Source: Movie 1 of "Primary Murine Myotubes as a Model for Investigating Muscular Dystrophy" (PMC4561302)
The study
The authors isolate satellite cells (muscle progenitors) from adult C57BL/6 male mice, let them fuse into myotubes, and compare these with isolated adult muscle fibres in structure, calcium handling and lentiviral transduction, to judge their use as a cell model.

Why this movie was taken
It is part of the basic characterisation of the myotubes. Satellite cells were isolated enzymatically from the slow-twitch soleus muscle, grown on Geltrex-coated dishes and kept in differentiation medium (2% horse serum) for 4 days. No electrical or chemical stimulus was applied. It is a single transmitted-light view (phase-contrast in appearance; the optics are not stated) with no fluorescent marker mentioned, so colours report no label. Lentiviral treatment is not mentioned for this movie. Frame interval, duration and scale are not given, there is no printed clock or scale bar, and many of the 408 frames are repeats (about 291 distinct).

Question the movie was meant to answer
How do the cells in this culture behave when left unstimulated, and does behaviour differ across the field?

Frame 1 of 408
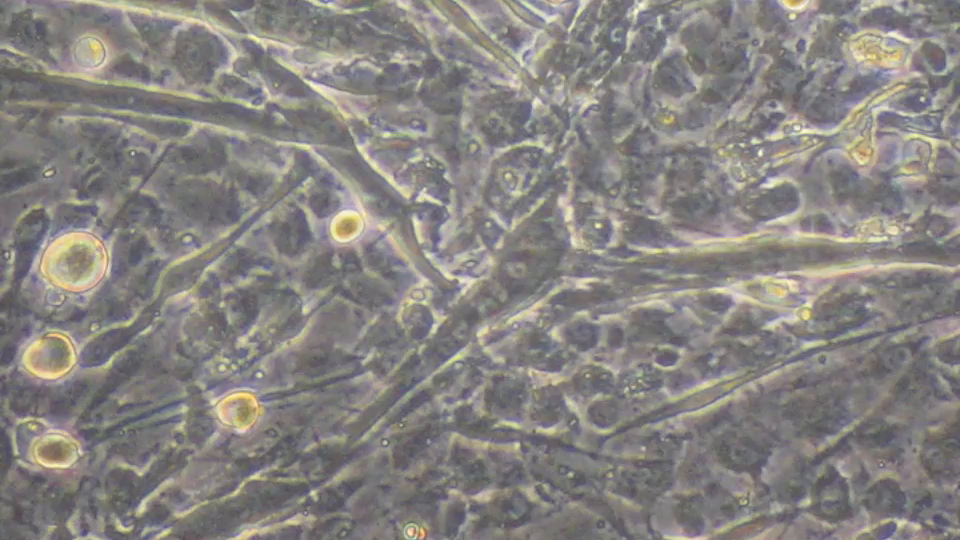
Satellite cells from the mouse soleus have left their progenitor state here, and after four days in low serum many have fused into myotubes, long syncytia that pool the cytoplasm and nuclei of many myoblasts. The thick, smooth, tapering tubes, several meeting or crossing near the middle of the field, are these products. Between them lies a near-confluent layer of flat, polygonal cells, probably unfused myoblasts mixed with fibroblasts, which phase contrast alone cannot separate. The bright, round cells are loosely attached or lying above the layer, and are probably dying or detached, though a rounded mitotic cell would look similar. The granular, refractile clusters are probably debris.

In other cultures, maturing myotubes assemble sarcomeres, sarcoplasmic reticulum and excitable membrane. Spontaneous depolarisation or calcium release then lets calcium bind troponin, so myosin pulls on actin and the tube twitches without any nerve. With no stimulus given, this movie asks which cells have reached that stage, and whether neighbouring tubes act together or independently.

One frame cannot show contraction, and striations are not resolved, so the tubes' contractile competence is still unknown. It serves as the reference: shortening should pull along a tube's axis and tug attached neighbours, whereas the flat cells should move only passively.

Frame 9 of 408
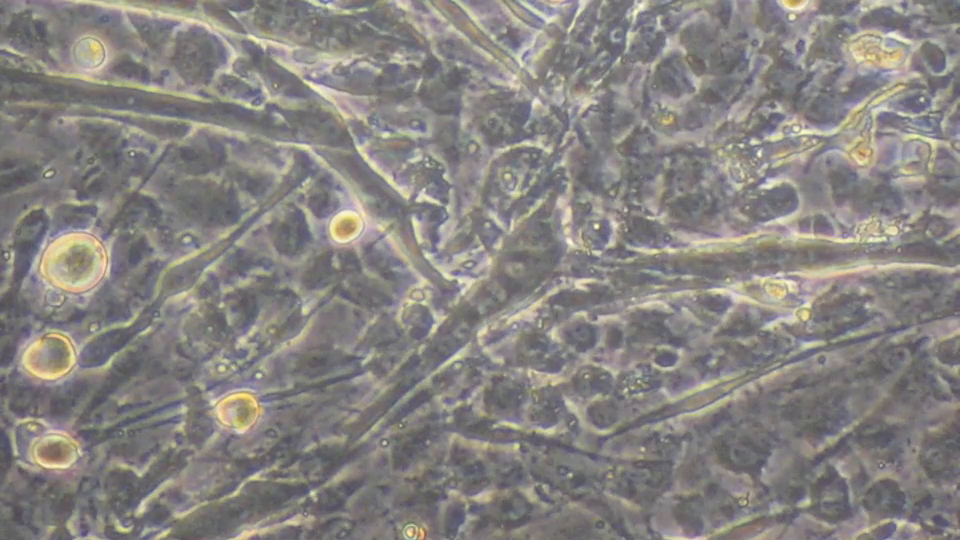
The myotubes are already contracting, in more than one place. By frame 3 the thick tube running from the central junction past the granular cells has shortened: the granular cell on its lower border and the cell with a bright granule at its base are drawn along it, away from the junction. By frame 7 both have slid back, so this is a complete twitch, a brief pull with recoil.

At frame 7, with that tube relaxed, a second body pulls. This is a broad, granular body beside the forked thick tube on the other side of the junction, probably also a myotube. It jerks along its own length, away from the junction, and is nearly back by frame 9. The flat cells beside each body are carried along, while the large rounded cells barely move, so stage drift, which is slow here, does not explain either event.

Two pulls in opposite directions at different moments suggest two separate contractile units. Each probably releases calcium from its own sarcoplasmic reticulum, lets myosin engage actin, and then pumps the calcium back. In rat cultures, young myotubes likewise contract spontaneously and fire action potentials as they do (PMC5095645).

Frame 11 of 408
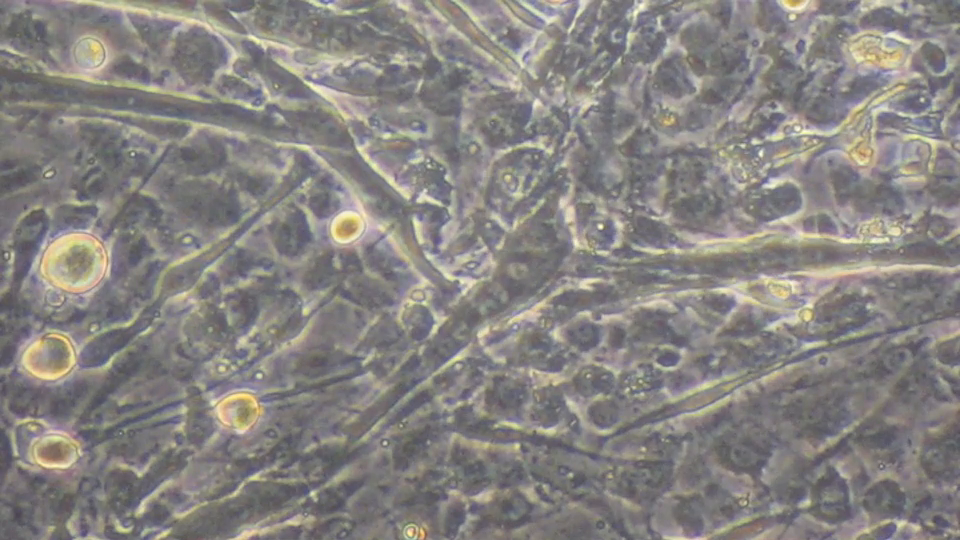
The thick myotube running from the central junction past the granular cells shortens for the second time. In one step it draws the cell with the bright granule at its base, the granular cell on its lower border and the junction's inclusion-like spot along its axis, away from the rounded cells. The flat cells beside the tube follow, and the debris farther above goes the same way by a smaller amount. The large rounded cells stay nearly still, and so does the granular body beside the forked tube. Stage drift would carry everything equally, so this is a pull that fades with distance through the cell layer.

Probably, calcium released from the sarcoplasmic reticulum has again let myosin engage actin, with the tube's far end, near or beyond the edge of the view, acting as anchor. The junction and adhering cells move because they are attached. The second contractile body resting while this tube is shortened supports separate triggering of the two.

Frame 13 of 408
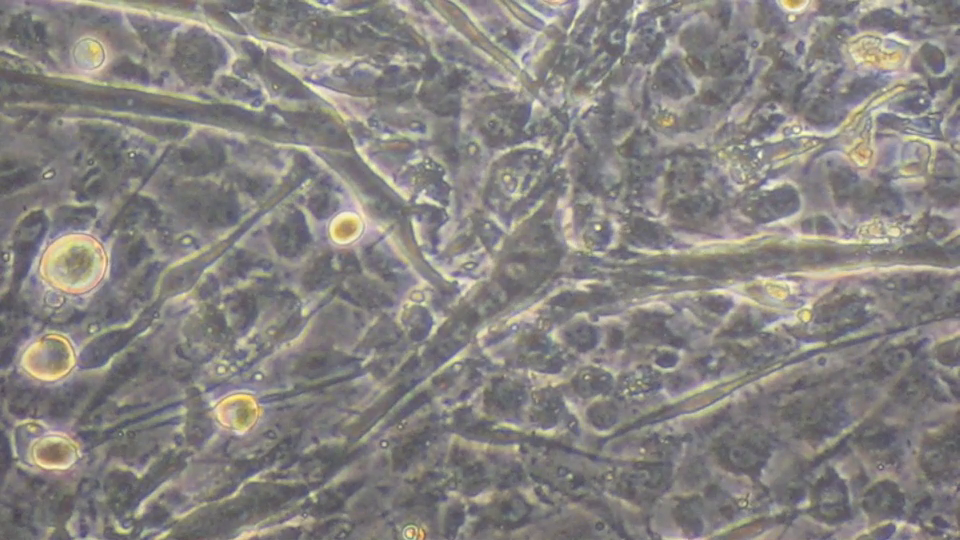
The thick myotube is partway through relaxing. The whole field, rounded cells included, steps together between frames 11 and 13, so part of the visible slip is stage movement. Measured against distant cells, the granular cell on the tube's lower border, the cell with the bright granule at its base and the junction's inclusion-like spot have still come back by roughly half, toward the junction. The tube is therefore releasing its neighbours but has not yet regained its resting length.

A pull that reverses along the same axis fits a twitch better than migration or steady retraction. Relaxation probably begins as SERCA returns calcium to the sarcoplasmic reticulum and myosin detaches, so the stretched junction and cell layer pull the tube out again. The granular body beside the forked tube stays at rest, so it is not what draws these cells back.

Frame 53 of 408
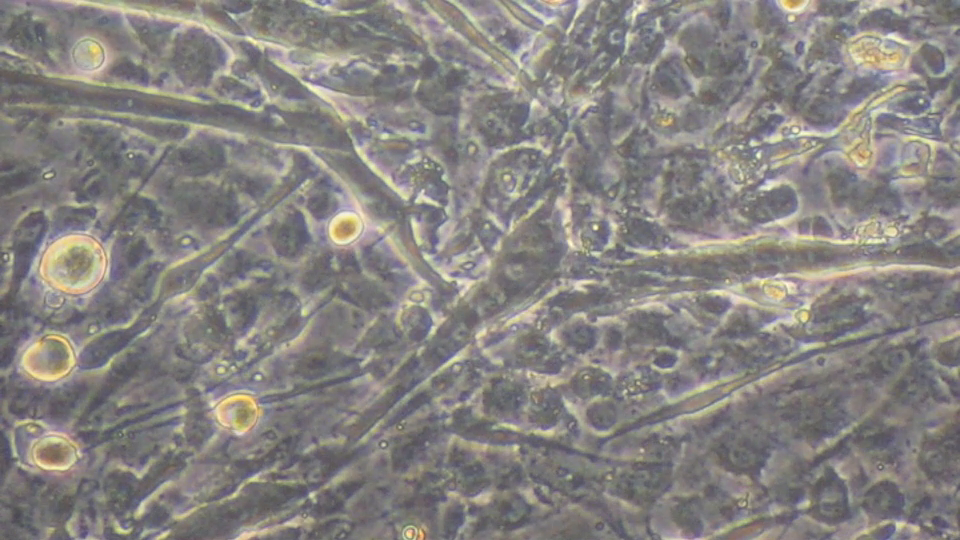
The culture is beating at three separate sites. The thick tube beyond the junction finishes relaxing by frame 15, then twitches again near frames 22, 33 and 43, each time drawing the granular cell on its lower border away from the junction and letting it slide back within about four frames. With the second twitch, this makes a run of four about ten frames apart, after which it stops.

The granular body beside the forked tube pulls near frames 15, 24, 33, 43 and 53. The last comes with the thick tube at rest, so it is not simply being tugged by that tube. The junction's broad body also contracts by itself: its upper tip and the tube entering from the opposite side draw toward each other and part again, about every five to six frames. This is so quick, at fewer than three separate images per beat, that its true rate could be higher.

The first two sites fall into step at frames 33 and 43. That could be chance between similar rhythms, or weak electrical or mechanical coupling. Repeated full recoil implies working calcium release and reuptake at each site, although calcium is not measured.

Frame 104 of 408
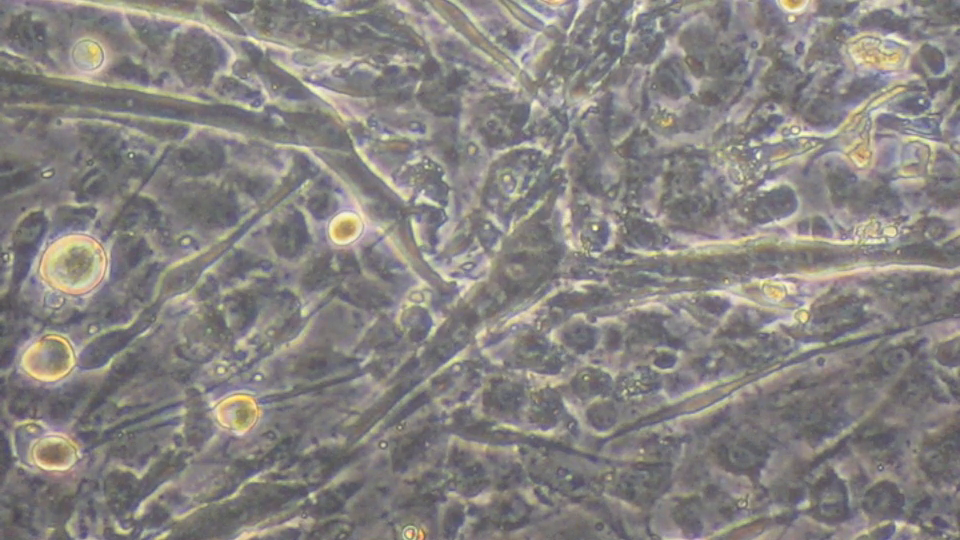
The thick tube beyond the central junction rests, while its neighbours keep beating. Its attached granular cell makes no fast excursion and only creeps very slightly back toward the junction, perhaps slow elastic recovery after the run of twitches. Over the same frames the granular body beside the forked tube pulls five times, near frames 63, 71, 81, 91 and 101. The junction's broad body shortens about nine times, its tip and the opposite tube drawing together at each beat.

The rest therefore belongs to one tube and not to the culture. Since its neighbours go on under the same medium and temperature, its pause probably lies in its own membrane or calcium store, for instance a membrane that has fallen below its firing threshold after a burst. The beating junction, which physically joins this tube, evidently does not drive it to contract, so the two are probably not parts of one freely conducting syncytium. Neither voltage nor calcium is measured, so this remains an inference.

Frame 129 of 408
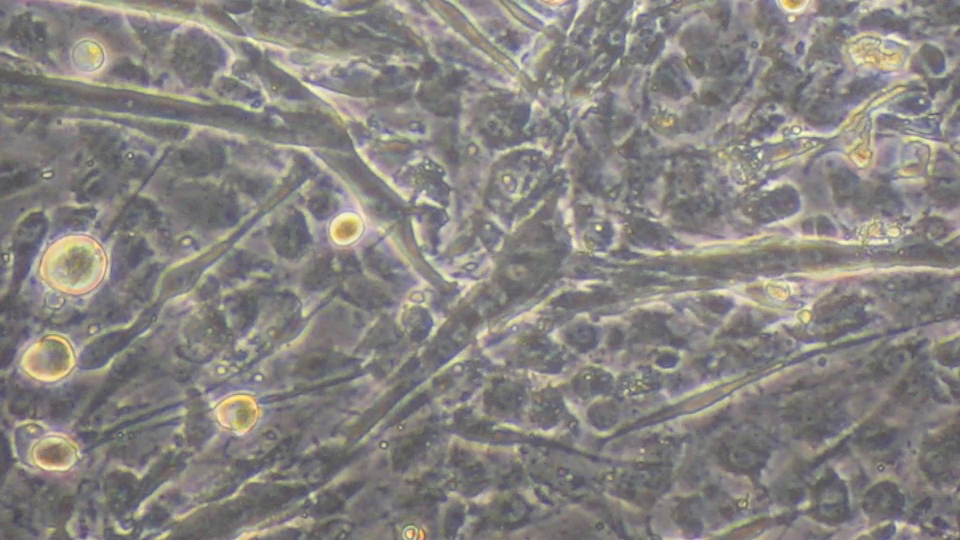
The thick myotube beyond the central junction shortens again, for the sixth time, ending a lull of about 86 frames. Its attached cells begin to slip faintly at frame 127. By frame 129 the cell with the bright granule at its base and the granular cell on its lower border have moved clearly along the tube, away from the junction. The junction's inclusion-like spot goes about two-thirds as far, and the flat cells just below follow. The surface of the tube moves most around its middle and little at its far end, so the far half is shortening and the near half is being stretched. The large rounded cells barely move.

The tube had therefore stayed excitable during the lull, and a new calcium release has probably let myosin engage actin. The granular body beside the forked tube, which also pulled near frames 110 and 119, pulls in the same image, 129. Since it beat through the lull without any answer from the thick tube, a shared trigger is possible but not shown. The junction's own beat continues throughout.

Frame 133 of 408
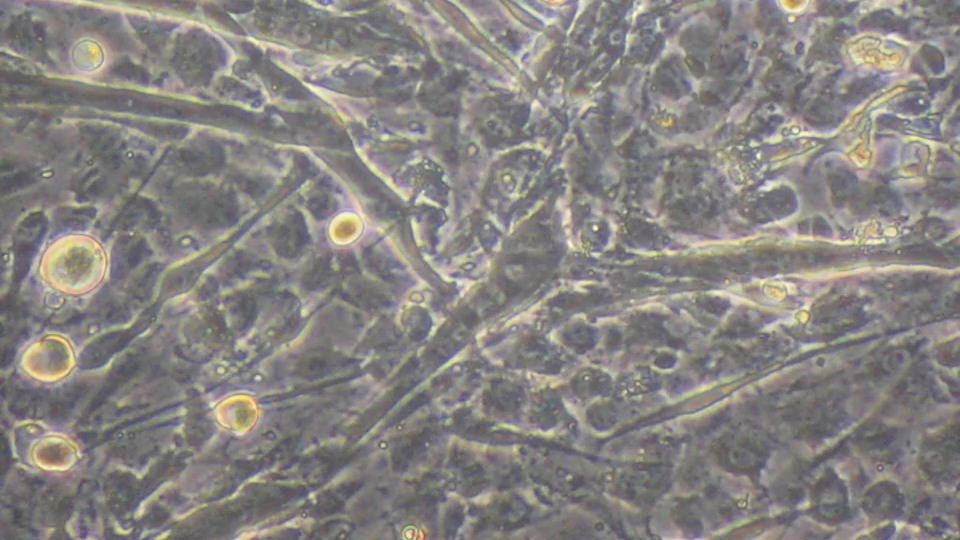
The thick myotube beyond the central junction relaxes, completing its sixth twitch. The cell with the bright granule at its base and the granular cell on its lower border stay pulled through frame 130. By frame 131 most of the displacement is gone, and by frame 133 they are back at rest. The junction's spot, the flat cells below, the granular bodies on the tube's upper edge and, to a smaller extent, the debris farther above return with them, while the large rounded cells hardly move.

This prompt, full recoil makes the movement a twitch and not crawling or lasting retraction. Probably, SERCA has cleared enough calcium for myosin to disengage, and the stretched near half of the tube and its attachments restore its length. The granular body beside the forked tube, which pulled at the same time, returns over the same frames. The junction's broad body beats again at frame 131, while the tube is letting go, so its rhythm is not held up by the neighbour's twitch.

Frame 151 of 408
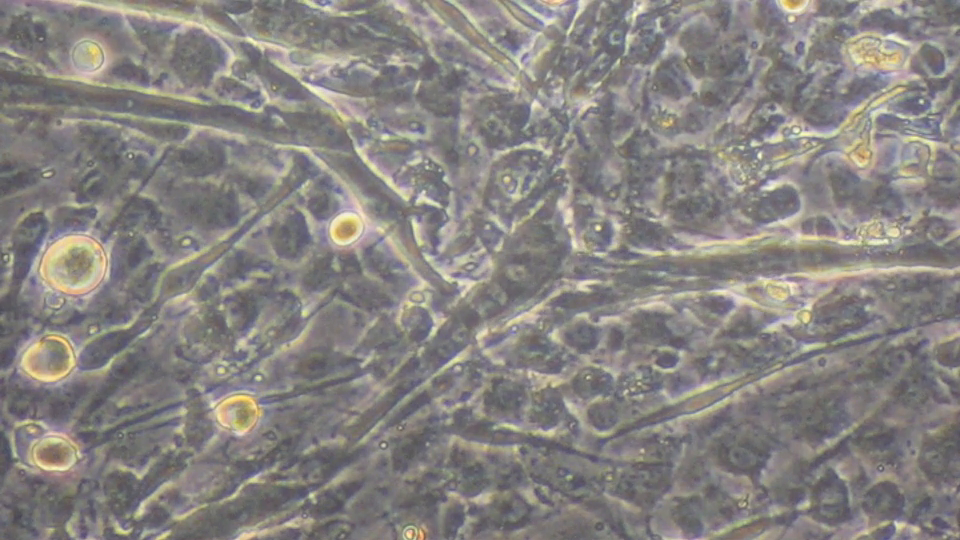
The thick myotube beyond the central junction shortens for the seventh time. It rests after the last recoil, then its attached cells start to slip at frame 149 and are fully pulled by frame 151, along the tube and away from the junction. The granular cell's outline smears and the tube's base loses fine texture, probably from motion during the exposure. The junction's spot and the flat cells below follow by smaller amounts; the large rounded cells stay put.

The same syncytium has probably released calcium again, about 22 frames after its sixth twitch, so its sarcoplasmic reticulum can refill within that time. The granular body beside the forked tube pulls near frames 141 and 151, again in the same image as the thick tube at 151 but alone at 141. The junction's broad body goes on beating every five to six frames. The three sites thus have different patterns: two nearly regular and one intermittent, which suggests that excitability varies from tube to tube.

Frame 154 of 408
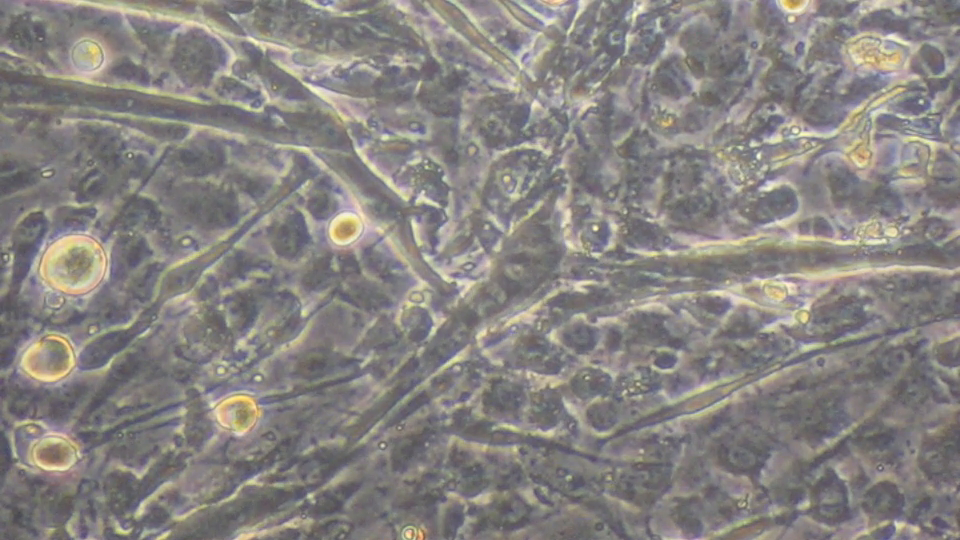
The thick myotube beyond the central junction relaxes, and a further myotube now twitches for the first time. The granular cell on the thick tube's lower border is still pulled at frame 152. By frame 153 it has slid most of the way back toward the junction and regained a sharper outline, and the cell at the tube's base and the junction's spot return with it. The granular body beside the forked tube recoils in the same step.

At frame 153 a broad tube lying beyond the lower end of the tube that enters the junction from the opposite side, close to a rounded cell, is drawn sharply along its own axis, away from the junction. It had been quiet until then, so it was competent but not triggered. Its pull comes one image after the thick tube's, and the cells between the two are not carried along, so a mechanical tug is an unlikely cause. A spreading electrical signal or coincidence could explain the timing, and a single event cannot separate them. The fourth site shows that contraction is not confined to one exceptional tube.

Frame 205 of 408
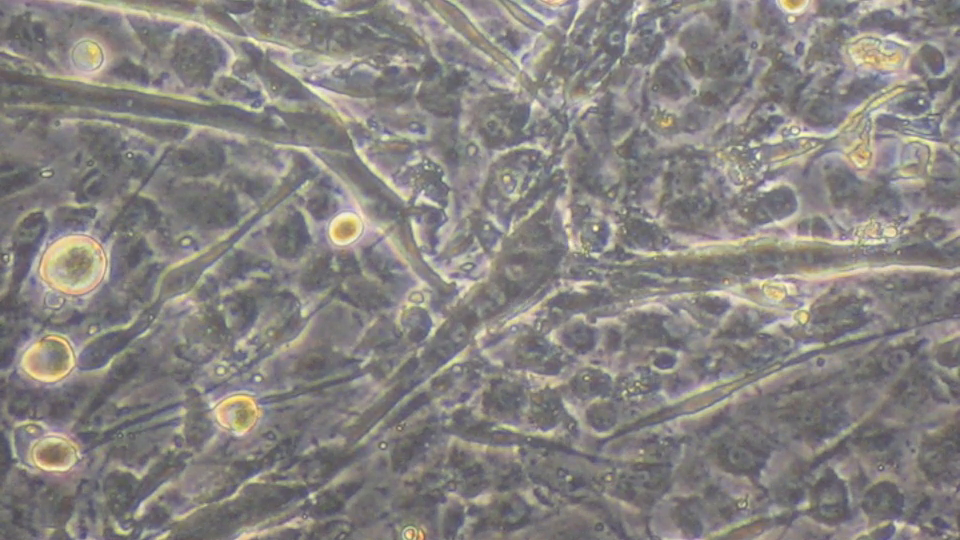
Four contractile sites are active here, each with its own timing. The broad tube beyond the opposite tube's lower end relaxes by about frame 157, then twitches again at frame 173 and recoils within two to four frames, while the thick tube beyond the junction lies still. The thick tube gives its own eighth twitch at frames 189 to 191: the granular cell on its lower border and the cell at its base slip away from the junction and are nearly back by frame 195. The lower tube does not answer, so the two are not firmly linked, even though their previous twitches fell one image apart.

The granular body beside the forked tube pulls five times, near frames 161, 173, 181, 191 and 201, and the junction's broad body about nine times. Gaps between the thick tube's twitches have ranged from about 8 to 86 frames, whereas these two neighbours keep almost even time. Probably, the regular sites have a pacemaker-like depolarisation or calcium cycle, and the intermittent ones reach threshold only by chance. Which mechanism operates cannot be told without voltage or calcium.

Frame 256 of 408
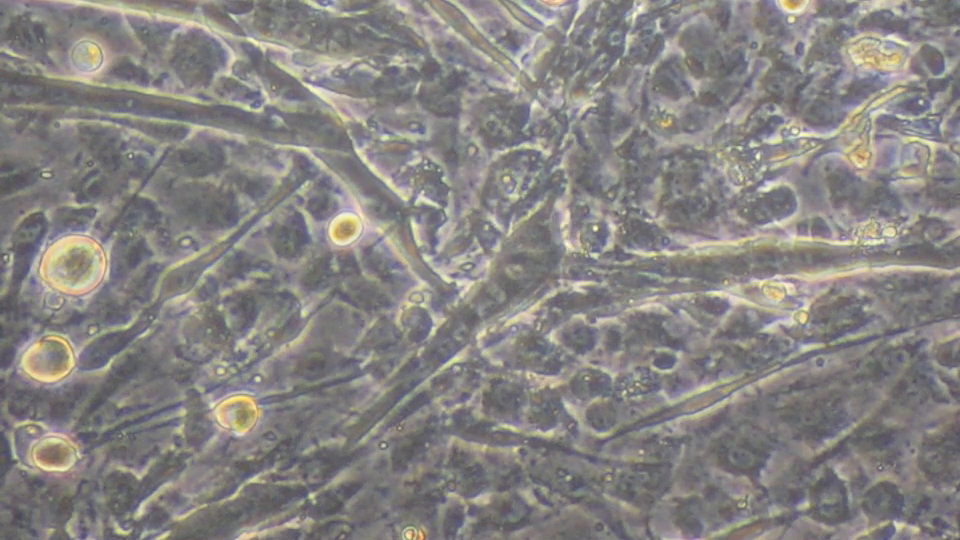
The thick tube beyond the junction and the broad tube beyond the opposite tube's lower end both rest, with no twitch in this interval. The other two sites keep time. The granular body beside the forked tube pulls near frames 211, 221, 231, 243 and 253, and the junction's broad body shortens about ten times, its upper tip and the opposite tube drawing together at each beat.

The resting tubes show no lasting shortening, so they probably clear calcium well between firings. Their silence amid beating neighbours argues against a change in medium or temperature, and suggests that each tube's own threshold decides when it fires. It also shows that repeated tugging by an adjacent beating body is not enough to set them off. Fatigue and ordinary quiescence look the same here. The two steady sites show no obvious loss of amplitude, so whatever calcium and energy each beat costs is restored within one cycle.

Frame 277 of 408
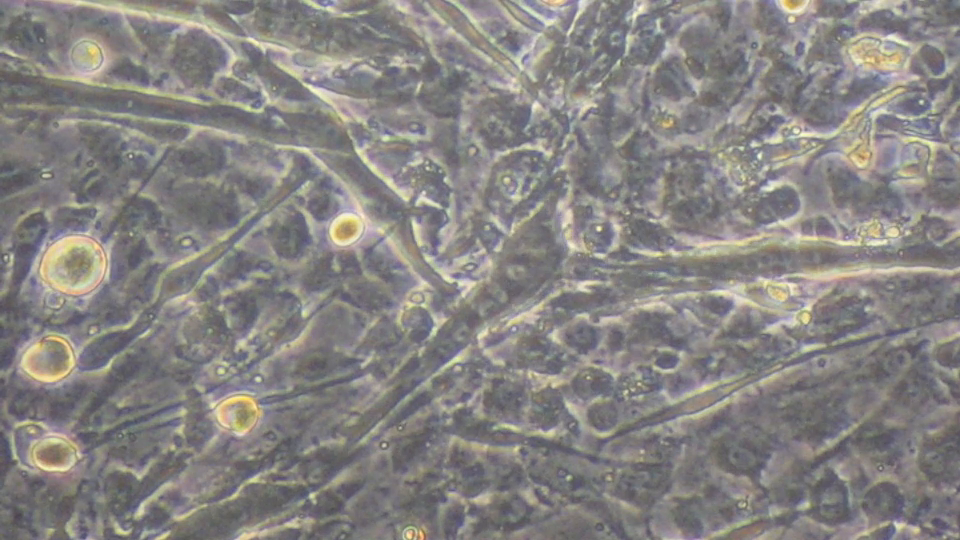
The thick myotube beyond the central junction shortens for the ninth time, so its long quiet spell was not lasting loss of excitability. Its attached cells hold position through frame 275. At frame 277 the granular cell on its lower border, the small bright body beside it and the cell with the bright granule at its base have all slipped along the tube, away from the junction. The junction's spot and the flat cells below follow by smaller amounts, and the large rounded cells move little. The tube's base looks smoother, probably because it is drawn taut or blurred by motion.

This onset comes about 86 frames after the eighth twitch, similar to the earlier lull. A new calcium release has probably let myosin engage actin. The granular body beside the forked tube pulls at frames 263 and 275, and is already back when the thick tube is fully shortened. The two are therefore not always simultaneous, and at most loosely coupled. The junction's broad body keeps its fast beat up to the twitch.

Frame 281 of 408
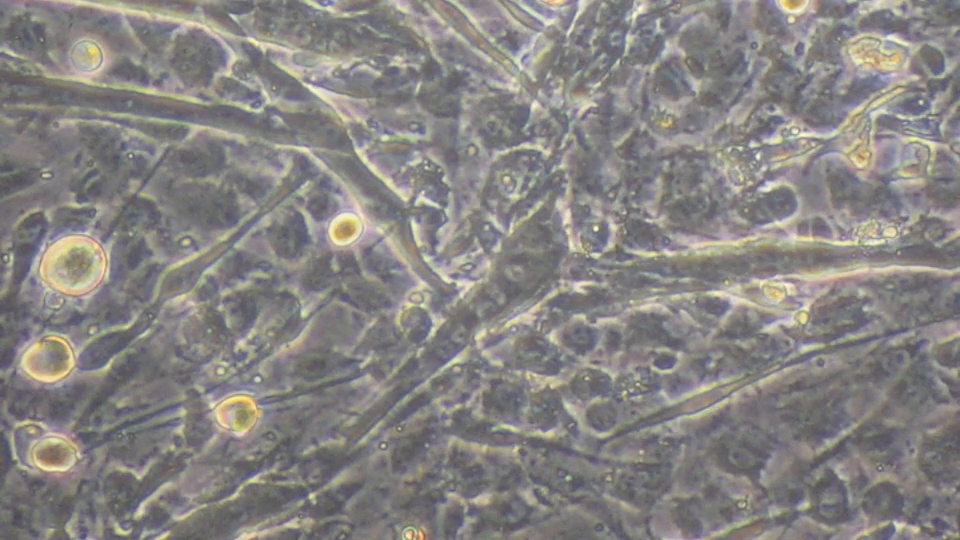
The thick myotube beyond the central junction relaxes, completing its ninth twitch. The cell with the bright granule at its base and the granular cell on its lower border stay pulled through frame 278. At frame 279 about two-thirds of the displacement has gone, and by frame 281 nearly all of it. The small bright body and the flat cells below return too, and fine texture reappears at the tube's base. The debris farther above recoils by less, and the rounded cells hardly move.

The return supports a twitch and not lasting retraction. The long lull has not obviously slowed relaxation, so calcium reuptake, myosin detachment and elastic recoil probably act together as before. The granular body beside the forked tube stays at rest through this recoil, so the cells are returning with their own tube and are not being drawn back by a pull from the other side.

